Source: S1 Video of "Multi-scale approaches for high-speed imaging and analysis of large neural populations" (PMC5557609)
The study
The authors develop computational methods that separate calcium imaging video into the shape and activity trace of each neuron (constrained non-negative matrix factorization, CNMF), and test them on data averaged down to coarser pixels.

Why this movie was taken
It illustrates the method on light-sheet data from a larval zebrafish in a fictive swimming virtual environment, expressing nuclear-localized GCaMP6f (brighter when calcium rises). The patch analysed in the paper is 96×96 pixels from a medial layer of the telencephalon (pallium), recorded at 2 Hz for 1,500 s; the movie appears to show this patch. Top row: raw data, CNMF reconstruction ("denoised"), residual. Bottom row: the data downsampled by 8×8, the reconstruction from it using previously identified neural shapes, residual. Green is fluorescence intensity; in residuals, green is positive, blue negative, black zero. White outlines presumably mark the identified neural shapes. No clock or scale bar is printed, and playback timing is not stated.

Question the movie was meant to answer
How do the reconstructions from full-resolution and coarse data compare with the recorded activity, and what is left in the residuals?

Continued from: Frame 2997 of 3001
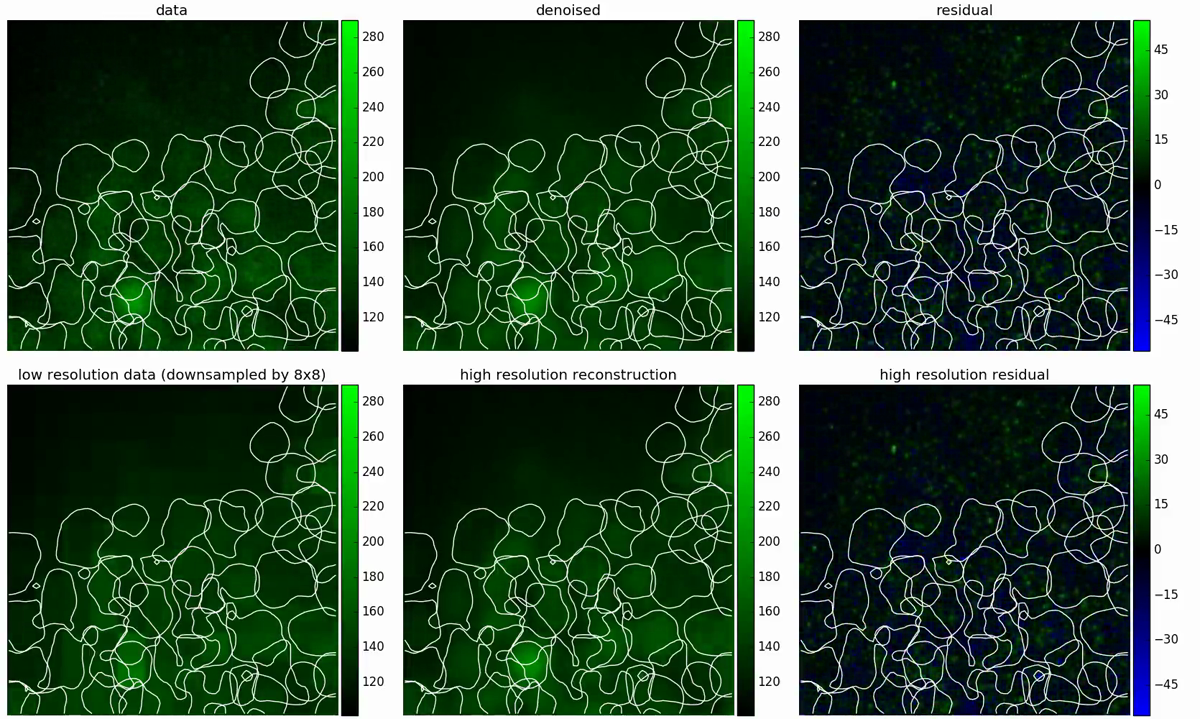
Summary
Firing in these zebrafish pallial neurons lets calcium enter and reach the nucleus, where GCaMP6f brightens; brightness falls as calcium is cleared. Times assume one frame per 2 Hz sample. In the first four to five minutes, edge, corner and isolated neurons fired repeatedly, the edge and outermost corner cells often together and the isolated neuron on its own course. The inner corner neuron had strong, separate bouts between about 65 and 277 s. Activity then became sparser but never stopped. One overlapping edge neuron fired in bouts from about 618 to 853 s, strongest at 828 s. The lower central neuron burst at about 627 s and more weakly at 915 s, the outermost corner neuron at 1,050 s, and an inner neuron strongly at about 1,145 and 1,194 s. Strong bursts rose within about 1.5–3.5 s where onset was resolved and mostly cleared within seconds, with a weaker tail, so later returns needed renewed firing. Touching neighbours often stayed dim, which favours cell-specific drive. Resting brightness also shifted slowly across the patch, so some late fading or brightening of cells may not be neural.

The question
The movie answers this largely, for known shapes. Both reconstructions place the main responses in the same neurons, and learned shapes restore rounded nuclei from a few coarse blocks (frames 43, 1254, 2290, 2388). Within eight well-separated responses, displayed brightness follows the raw data with correlations of 0.97–1.00 from coarse data and 0.98–1.00 from full-resolution data. In quiet periods both residuals are mostly speckle (frames 1730, 2381). Coarse errors are somewhat larger where active neurons overlap at the start (frames 1, 15). Most other errors have similar size at both resolutions: paired patches that come and go with activity (frames 937, 1247, 2101, 2221, 2388), probably imperfect or missing shapes, and late diffuse residual over the unoutlined region (frames 2787, 2997), probably background. Because shapes were supplied, the movie does not test finding neurons in coarse data.

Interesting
First, the edge neurons recur as a loose group whose members sometimes fire alone. A cell of the overlapping group and the distant outermost corner neuron correlate at about 0.65 early and 0.43 later, against chance values below about 0.28, and they are too far apart for simple overlap. They may share an input with varying thresholds. Confidence is moderate. Test by aligning all cells to stimulus and swim records.

Second, the inner neuron is nearly silent early, then has two saturating bursts about 49 s apart and weaker bouts near 957, 1,047, 1,137 and 1,368 s, while touching cells mostly stay dim. It could be tuned to a rare event or state, or be intrinsically bursting. I am fairly sure of the bouts, but not of the cause. Test by repeating virtual-environment events, and by patch recording with synaptic input blocked.

Third, resting brightness changes slowly over 25 minutes. The lower central neuron's baseline rises, as do many cells on the side away from the active edge, while most edge and corner cells fall. The large central neuron loses its initial glow but later brightens slightly too. The resting pattern resembles itself between successive periods yet barely matches the start by the end, even in the unoutlined region. Slow drift in depth explains this more simply than a change in each cell's calcium, and it could also account for part of the decline in early-active cells. Confidence is moderate, because bleaching and slow calcium changes remain possible. Test with a calcium-insensitive nuclear reference marker and neighbouring planes.

